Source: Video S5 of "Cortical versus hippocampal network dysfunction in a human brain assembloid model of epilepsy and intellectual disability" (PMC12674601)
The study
The authors grow patient iPSC-derived cortical or hippocampal organoids, fuse them with ganglionic eminence (GE) organoids, which supply inhibitory interneurons, and ask how gain-of-function SCN8A variants (sodium channel Nav1.6; developmental and epileptic encephalopathy 13) affect network activity in each region.

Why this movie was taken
It is one of the example recordings of spontaneous calcium activity in hippocampal + GE assembloids (Hc+GE), here from patient 1 (Mut P1, p.R1872L). Neurons express GCaMP7f from an AAV with a synapsin promoter (brighter when calcium rises; shown in yellow, presumably a display colour). Two-photon imaging 14-16 days after infection at days 88-95; field about 0.5 × 0.5 mm. The first and last frames show different fields, with the authors' printed labels "Synchronized" and "Unsynchronized", so the file seems to join two clips. Acquired at 31 Hz; the printed clock runs from 0 to 96.612, probably seconds, about 0.19 per movie frame. No scale bar is visible in these frames.

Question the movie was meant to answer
Which cells change in calcium signal, when, and how are the changes related in time between cells?

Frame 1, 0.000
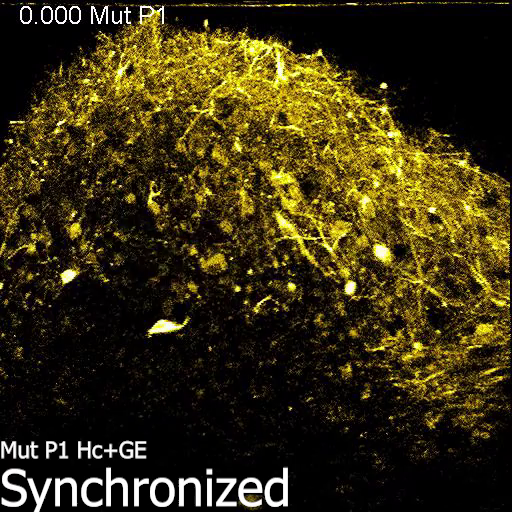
This fused organoid holds two neuronal populations: excitatory hippocampal neurons and GE-derived inhibitory interneurons. The synapsin promoter drives GCaMP7f in both, so the signal alone cannot separate them. When a neuron fires, voltage-gated calcium channels open and GCaMP7f brightens within tens to hundreds of milliseconds, then fades more slowly as calcium is cleared; it therefore reports bursts better than single spikes. Nav1.6 concentrates at the axon initial segment, where spikes begin. In other work, R1872L impairs channel inactivation and so raises excitability. The recording asks whether such neurons, wired together with interneurons, fire together or independently.

At this moment the rim of the tissue is a dense felt of labelled neurites, with thicker, branching dendrite-like processes and many dim cell bodies among them. Dark, rounded gaps are probably cells that lack the sensor. The deeper interior gives little signal, through sparse expression, fewer neurons or poorer light penetration. A few somata, including one tapered cell with a process, far outshine their neighbours, but one frame cannot distinguish active firing from high sensor expression or chronically raised calcium. Most somata are dim, so this could be a quiet interval; the "Synchronized" label is the authors' classification, still to be tested.

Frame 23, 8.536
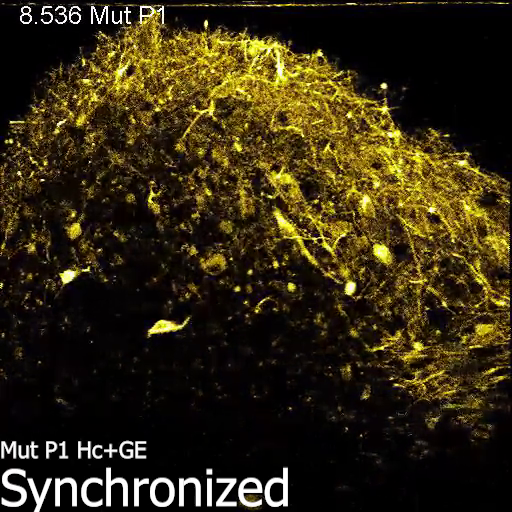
The network fires no population burst over these 8.5 s; instead, several neurons lose calcium together, as they would after a shared event. The broad soma beside the branching dendrites and the spindle-shaped neuron near it fade progressively. The tapered cell falls too, losing roughly a fifth of its signal by clock 8, and a short curved process nearby stays high for about 4 s before dropping by half. A larger soma deeper in the tissue settles into a ring, as expected when GCaMP7f is mostly kept out of the nucleus.

The opening frame therefore probably caught the peak or early tail of an earlier event rather than true quiet. GCaMP7f itself relaxes faster than this, so the slow fade would reflect pumps and exchangers clearing a large calcium load, or firing that tapers off. Gradual bleaching contributes to the mild dimming of the rim.

In the last 0.4 s the tapered cell brightens again and recovers more than half of what it had lost, while the rim neuropil and fibre-rich zone have hardly changed. That cell is thus active, not merely bright from high expression, and it is ahead of its neighbours here.

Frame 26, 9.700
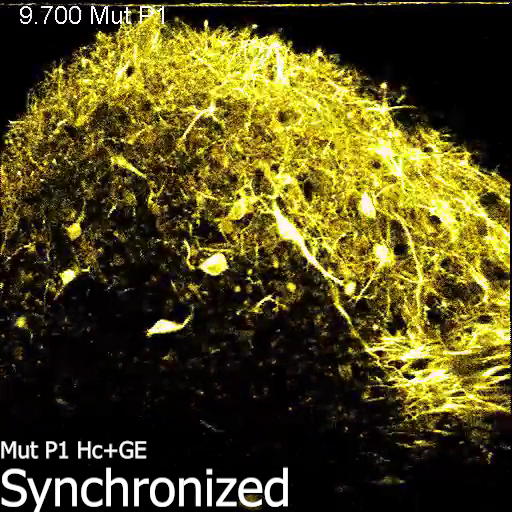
The network now fires together: calcium climbs across the rim neuropil, the fibre-rich zone and many somata within about 1.2 s, the shared onset missing until now. The rim neuropil gains roughly 70% and the fibre zone more than doubles. The tapered cell, already rising at clock 8.5, is the first, followed some 0.3-0.4 s later by the large spindle-shaped neuron and the elongated neuron below the rim. The rim and fibres reach half their rise near 9.1, and the ring-like soma at about 9.2, so recruitment is staggered. The spindle neuron's signal also runs along a long process, apparently its own, toward the fibre-rich zone. An early cell need not be the trigger.

Recurrent glutamatergic excitation probably spreads the burst, with calcium accumulating over repeated spikes. Mutant Nav1.6 could help sustain firing, but this clip alone cannot show that. Interneurons may fire too; GCaMP7f in both cell types cannot reveal whether inhibition fails.

Several small round somata do not clearly rise, and the interior stays dark, arguing against a general brightness shift. The round somata may be non-participants, although they are so bright that display saturation could hide a rise.

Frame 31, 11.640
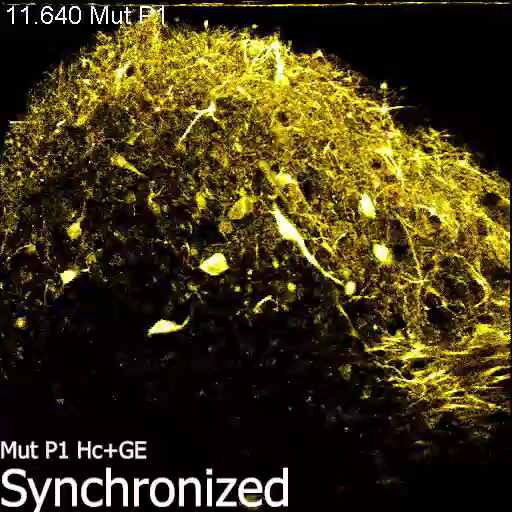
The network burst is ending, and calcium clears first from the thinnest compartments. From about clock 10 the rim neuropil and the fibre-rich zone fade together, and the long process thought to belong to the spindle neuron dims along its far stretch. The spindle soma and its thick proximal process stay bright, as does the previously ring-like soma. The tapered cell, first to rise, is also past its peak and falling slowly.

Fine neurites have more membrane per volume, so pumps and exchangers empty them sooner. Cell bodies hold a larger load, though display saturation may hide early decay there. The gradual fall suggests that firing stopped or thinned out; synaptic depression, calcium-activated potassium currents or interneuron inhibition could each do this.

Not every compartment peaks with the crowd: a short process at the rim and a round soma above the ring cell reach their maximum roughly 1-1.5 s after the neuropil, possibly delayed recruitment or slower filling. The branching neuron near the rim instead rises with the burst and only stands out later because the felt around it fades faster. Shared decline after a shared rise strengthens the case for a synchronized event, but not for its cause.

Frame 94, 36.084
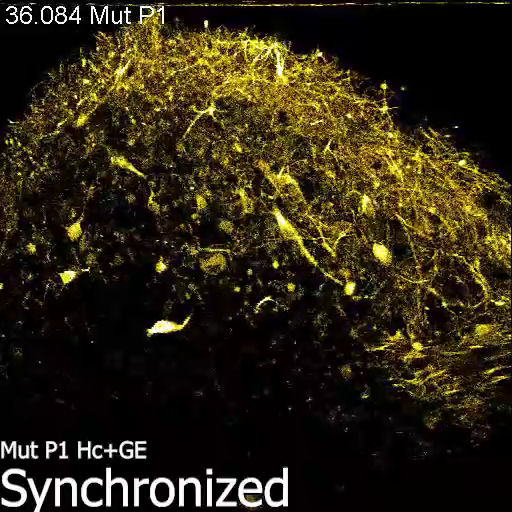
The network recovers from the large burst but does not rest: smaller population events follow at about clock 19.0, 27.5 and 36.1, so with the burst at 10 the activity recurs roughly every 9 s. Each time the tapered cell fires strongly and first, by about 0.2-0.6 s, while the spindle neuron brightens modestly and the rim neuropil gains only some 5-8%. The fibre-rich zone barely joins. These are partial events that recruit a subset of the cells in the big burst.

Between events the rim and fibres lose most of their extra calcium within about 4 s of the burst, and the ring-like soma within about 8 s. The spindle neuron is still falling when the next event lifts it again. This slow clearing probably reflects calcium load, buffering or firing that outlasts the burst.

Membership changes from event to event: the elongated neuron below the rim misses the one at 19, joins weakly and late near 28, and fires fully at 36. A small round soma near the ring cell flares abruptly at about 35 and stays bright. Incomplete recovery from synaptic depression or slow potassium currents, or strong inhibition, could keep these events small; the movie cannot separate them.

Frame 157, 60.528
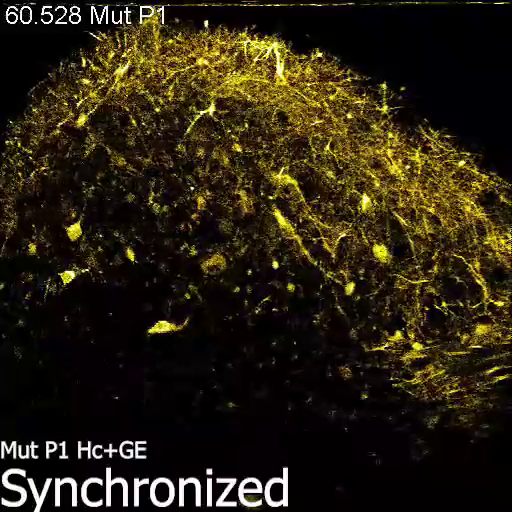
The network keeps its roughly 9 s rhythm, with two larger partial events at about clock 45.0 and 54.7. In both, the rim neuropil gains about 13%, the fibre-rich zone rises by nearly half, and the tapered cell and the elongated neuron below the rim fire. The ring-like soma rises only slightly. The spindle neuron flares strongly at 45 along its soma and thick process, then clears over about 8-10 s, but it hardly responds at 54.7, although the fibre zone rises just as much. The population event therefore does not depend on that cell, and each event draws on a different mix of neurons.

The tapered cell is again at or ahead of the front, by as little as 0.05 s over the spindle neuron at 45 but by several tenths of a second at 54.7. In the newborn rodent hippocampus, comparable population events recur at 0.05-0.5 Hz, need a persistent sodium current and are triggered by hub interneurons (PMC5572250); whether that applies here is a guess.

The small round soma near the ring cell fades smoothly by 45, which completes a calcium transient. Another small soma brightens between about 41 and 47 and stays bright, through sustained firing or a slight focus change.

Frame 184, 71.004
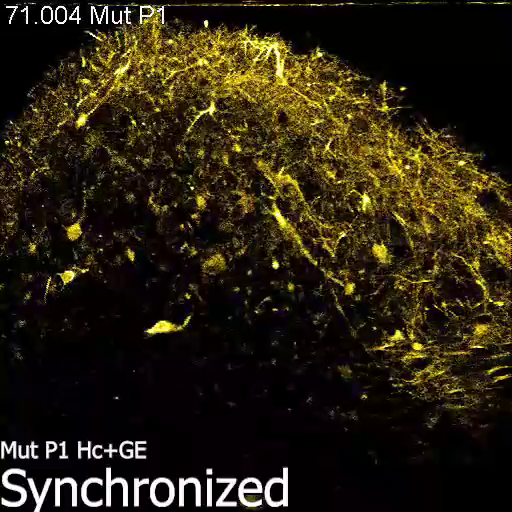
The network produces one weak event and is about to start another. At about clock 62 the tapered cell fires fully and the spindle neuron and ring-like soma rise slightly, but the rim neuropil gains only about 5% and the fibre-rich zone and the elongated neuron do not join. Excitation evidently reached a few cells and stopped, so the tapered cell's activity alone does not guarantee a network burst.

For the next 7 s or so the tissue dims gently. The tapered cell then turns upward within the last 0.4 s and by 71.0 has made about two-thirds of its next rise, whereas the spindle neuron has gained only about a tenth of its own and the rim and fibres almost nothing. The timing, 8-10 s after the previous event, fits the rhythm established earlier.

An intrinsic pacemaker current in the tapered cell could give it this lead, or it could be the first visible target of an unseen, deeper source. Fine processes beside small somata sharpen during the interval without a neuropil rise, which may partly reflect slow focus drift, but drift would not produce a repeated fast rise and slow fall in one cell.

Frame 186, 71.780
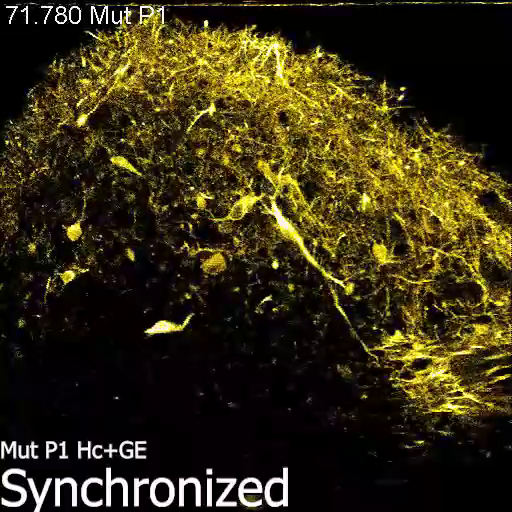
The network fires its second large burst, about 62 s after the first, and recruits many of its cells within roughly 0.8 s. It falls on a beat of the roughly 9 s rhythm but is far larger than the partial events between: the rim neuropil gains about 40% and the fibre-rich zone more than doubles. The tapered cell, already well up at clock 71.0, is near its peak by 71.4. In that first 0.4 s the spindle neuron brightens along its soma and thick process, the elongated neuron below the rim appears, and rim and fibres begin to rise. In the next 0.4 s the neuropil and fibre zone approach their peak, a soma beside the spindle neuron lights up with its processes, the ring-like cell fills, and a thin process becomes continuous into the fibres.

That soma scarcely joined the partial events, and the ring-like cell joined them only weakly, so the full burst reaches a further tier of neurons. Spikes travel in milliseconds, so the stagger probably reflects synaptic recruitment and calcium building over repeated spikes. Why this beat ignited the whole field is not shown; recovery of synapses, weaker inhibition or chance coincidence of early cells could each tip it past a threshold.

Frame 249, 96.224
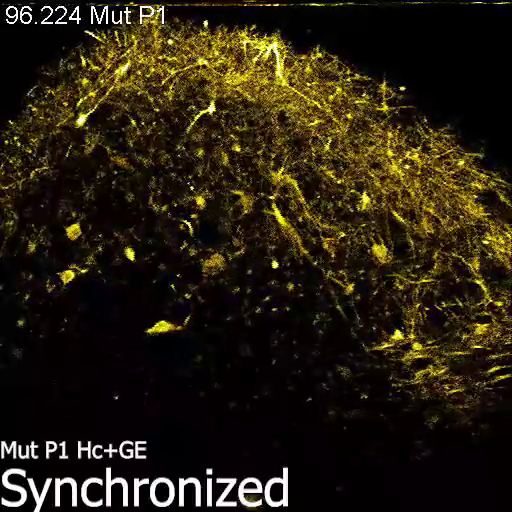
The second large burst ends much like the first, and the rhythm continues with smaller events at about clock 81.1 and 90.0. Within about 4 s the rim neuropil and fibre-rich zone have lost most of the burst's extra calcium, and the soma beside the spindle neuron has faded with its processes. The spindle neuron clears more slowly, over roughly 8 s, as after the first burst, so its long tail looks like a property of that cell, perhaps a larger calcium load or continued firing.

The event at 81 is weak in the field, with the rim up about 10%, the fibres less than a fifth, the elongated neuron partly recruited and the spindle neuron barely changed. The one at 90 is stronger: the spindle neuron nearly doubles, the elongated neuron triples and the fibre zone gains over a third, far short of the full burst. The tapered cell fires first in both, a few tenths of a second ahead.

Graded recruitment on a steady beat suggests a regular early drive whose spread varies with the state of the network. By 96 all these cells have faded again. Neither mutant Nav1.6 nor weak inhibition is shown to cause the pattern.

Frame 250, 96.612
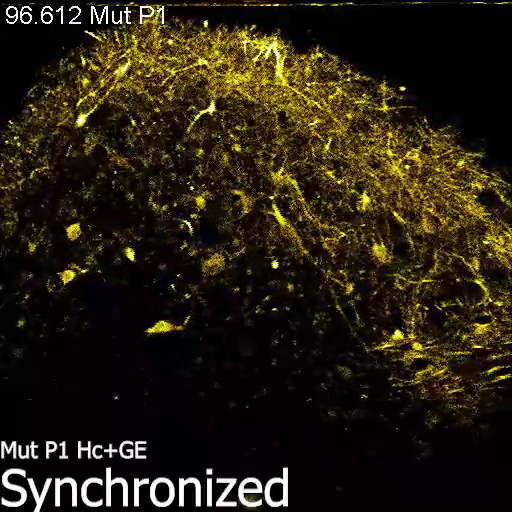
The network remains between events. Over about 0.4 s, the rim neuropil, the fibre-rich zone, the spindle neuron and the ring-like soma change no more than flicker. The tapered cell is still low and drifting down after its firing at clock 90, so there is no sign yet of the early rise that preceded the other events.

This is the last value on the printed clock, so the clip probably ends here, about 6.6 s after the last event and short of the next one expected. The ten events seen peak at intervals of about 7.8-9.7 s, averaging 8.9 s. A previous event near clock 0, which the opening fade suggested, would fit the same series. The beat is therefore regular while its size is not: only two events, seven beats apart, engaged nearly the whole field. A pacemaker-like cell or group could set the beat, with recovery from synaptic depression, slow potassium currents or varying inhibition deciding how far it spreads, but this clip cannot test that.

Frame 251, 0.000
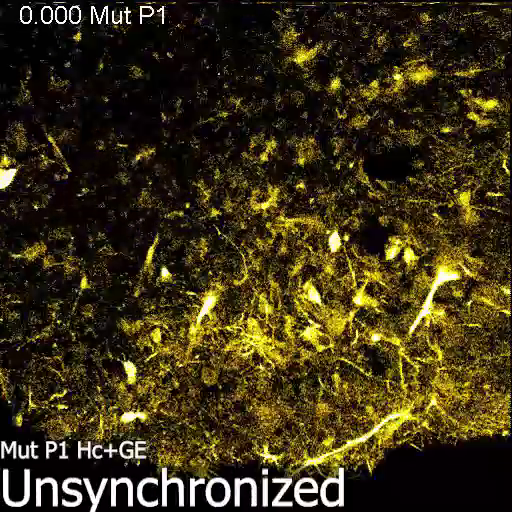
A different neuronal population of the same P1 genotype is now in view, with the clock restarted, so none of the difference from the previous field is a calcium response. Whether it is the same assembloid is unknown.

Many somata and processes stand out together near the tissue edge: a neuron with a tapering soma and one thick, dendrite-like process, several spindle-shaped and multipolar cells, and a long, thick neurite running along the rim. One soma is ring-like, as expected when the sensor stays out of the nucleus. Between them lies diffuse neuropil, thinning toward the interior. The bright cells could be firing, strongly expressing or chronically calcium-loaded, and one frame cannot tell which.

If the "Unsynchronized" label holds, somata should rise at separate times without a shared neuropil surge. Sparser recurrent excitation or stronger local inhibition could produce that despite the same variant. The first field set the test: it had a shared event about every 9 s, mostly small, and a large burst only about once a minute, so absence of small shared events should show quickly, but absence of a large one needs the whole clip.

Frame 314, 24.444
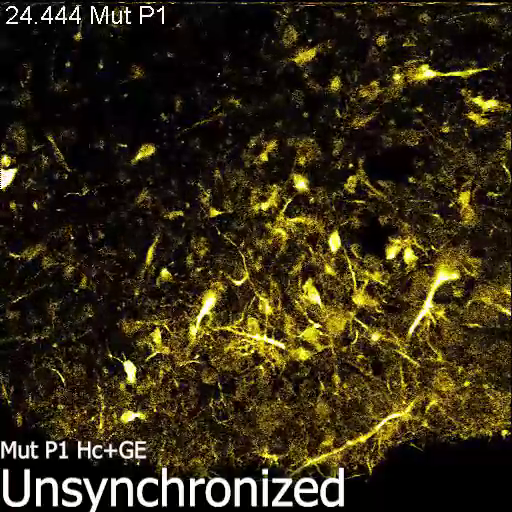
Individual neurons fire without drawing in the network. An oval soma in the sparse interior flares within the first second and fades by about 10. A small soma bordering that interior starts bright, goes dark by about 12 and fires again from 18.6. The long rim neurite brightens near 13. A round soma nearer the middle lights up at about 17 with its curved process; the neuron deep to the rim follows along its soma and long process at about 20, and the oval soma fires again at 22.5. A soma next to the round one begins only as the interval ends.

These onsets are seconds apart, far more than the few tenths of a second that separated cells in the first field, so they are not one burst. Some links between successive cells are possible but not shown. The rim neuropil never surges with them; it declines steadily, mostly early, through bleaching or the end of earlier activity. Weak recurrent excitation or effective inhibition probably keeps each cell's activity local.

The multipolar neuron dims slowly while a straight neurite nearby sharpens, so focus drift may affect those. In the same length of time the first field had already shown two shared events, so "Unsynchronized" is supported.

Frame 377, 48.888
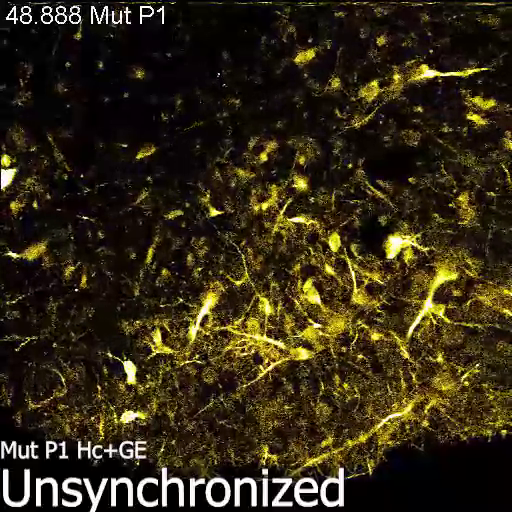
Neurons keep firing at different times, several of them repeatedly, with no shared surge in the rim neuropil. The soma near the middle that began at about 25 fires again near 29 and fades over roughly 10 s after its peak at 31. The neuron deep to the rim returns at about 35, 43 and 48. The small soma bordering the sparse interior fires at 27.5 and 40, and the oval soma, silent since its flare at 22.5, fires again at 46.6 along its process. Each cell seems to follow its own timetable: the deep neuron fires at 35 without the oval soma.

A neuron bordering the dark gap instead climbs over about 12 s and stays bright. The soma touching it dims over the same period, so slow focus drift could produce both changes; sustained firing or slow calcium clearance would be the biological reading. A neuron near the rim shows a similarly gradual gain from about 45, which is equally uncertain, whereas the fast rises elsewhere are real calcium transients.

The first field would have shown several shared events in this time. Their absence, together with busy single cells, points to weak coupling or effective inhibition rather than to silent neurons.

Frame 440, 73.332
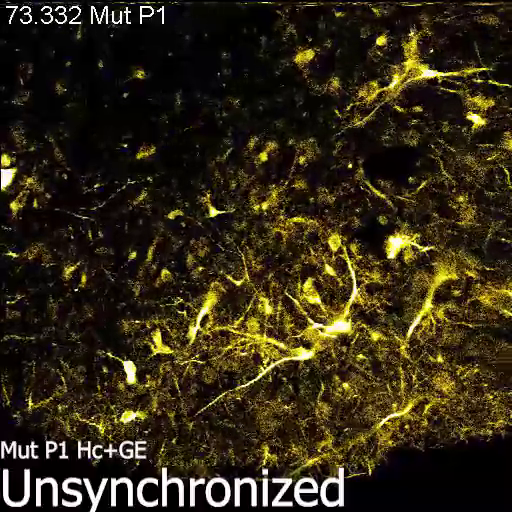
The network still shows individual firing without a population burst. The oval neuron of the sparse interior, quiet since about 47, flares at 67 along its soma and long process and fades over the next 6-8 s. At 57.4 a large branched neuron beside the deep one switches on within about a second, lighting its soma and dendrites, and then dims only slowly; so abrupt a rise is a calcium event, not drift. The small soma bordering the interior fires again at about 53, 60.5 and 67. Its intervals, mostly 7-13 s, resemble the first field's beat although the field does not follow it.

Near the rim, a neuron with a curved process brightens in two steps, at about 51 and 55, and stays bright, as does a neighbour with a long straight process. Steps suggest renewed firing, but slower creep around them and the broadening dark gap leave room for focus drift.

A few cells rise together near 58 and again near 67, about a quarter of the active sites each time, no more than independent firing would give by chance. The rim neuropil shows no matching surge. This supports weak coupling or effective inhibition between active cells.

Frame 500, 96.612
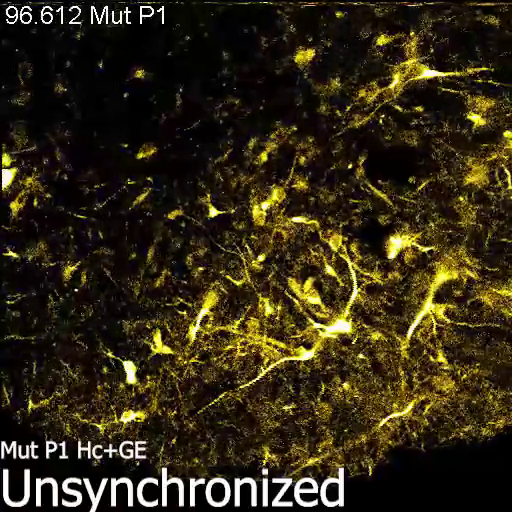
Neurons continue to fire separately, and the clip ends without a population burst. The oval neuron of the sparse interior fires twice, at about 77.6 and 85, each time along its soma and process, and fades between. As its second flare declines, a cluster of adjoining somata near the middle lights up with thin processes between about 87 and 89. The processes fade by 97 while the somata stay partly bright, fitting faster clearance in fine neurites.

Near 77 several scattered neurons do rise within about a second of each other: the oval cell, the small soma bordering the interior, the round soma and others, close to a third of the active sites. This is the nearest the field comes to a shared event, only just beyond chance, with a faint neuropil gain that does not spread. The cluster at 87-89 probably shares input or local connections. Weak long-range excitation or effective inhibition could confine both.

Some neurites sharpen slowly, so focus drift still contributes. Over 97 s, rises in different cells are almost uncorrelated here, whereas in the first field nearly all rose together. Both fields carry P1's variant, so genotype alone does not determine synchrony within one recording; local wiring or state probably matters.

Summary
The assembloid wires hippocampal neurons to GE-derived interneurons, and synapsin-driven GCaMP7f reports their firing as calcium. In the "Synchronized" field, the network fires a shared event about every 9 s: ten peaks from 10 to 90, spaced 7.8-9.7 s apart. Two, near clock 10 and 72, recruit almost the whole field within about a second. The other eight are partial, raising the rim neuropil by only some 5-14% with a changing subset of neurons. The tapered cell fires in all ten and reaches half its rise ahead of the neuropil each time, by about 0.2-0.6 s. After large bursts neuropil clears within about 4 s, the spindle neuron over 8 s or more. The opening fade fits an earlier event near clock 0.

In the "Unsynchronized" field, neurons fire repeatedly on their own timetables without a neuropil surge. One interior neuron flares near 0.5, 22.5, 47, 67, 78, 85 and 94. A small cluster fires at 87-89, and several cells coincide near 77, barely above chance. Weak coupling or effective inhibition could confine this activity. Focus drift may explain slow changes in some processes, but not the fast rises.

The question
Largely answered for timing. In the first field, nearly all active sites rise together (mean correlation of their rises about 0.84): compare 8.536 with 9.700, and 71.004 with 71.780; at 36.084 a partial event is under way. The order is tapered cell, then spindle and elongated neurons, then neuropil, fibres and ring-like soma. The spindle neuron skips some events, as at 54.7. Several round somata show little response, though saturation may hide it. In the second field, rises are nearly uncorrelated (about 0.02) across 97 s. The movie cannot identify cell types or establish who triggers whom. Nor does synchrony point to the variant: the paper's isogenic-control recording of the same assembloid type also shows a synchronized field, with three large bursts in 193 s, and an unsynchronized one. That control field shows no obvious 9 s partial events, but one field each proves no difference.

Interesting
1. The tapered cell leads every event, including those that recruit few others. It could be a pacemaker or hub, or the first visible follower of a hidden source. Its lead is well supported; a causal role is speculative. In newborn rodent hippocampus, hub interneurons trigger such events and intrinsic bursting by persistent sodium current favours them (PMC5572250), a current raised by SCN8A gain of function in mouse neurons (PMC12871382). Optically silencing this cell, then staining for interneuron markers, would test it.

2. The beat is regular but its reach is not: two full bursts, seven beats apart, among partial events. This suggests a recruitment threshold set by synaptic recovery or inhibition. The gradation is secure; the mechanism is not. Longer recordings, with GABA-A blockade and with altered synaptic release, would show whether partial events become full.

3. In the "Unsynchronized" field, a small soma still fires every 7-13 s, close to the other field's beat. Perhaps single-cell rhythms are similar in both fields and only coupling differs. Confidence is low, from one cell. Blocking glutamate receptors in a synchronized field would show whether individual cells keep their rhythm once uncoupled.

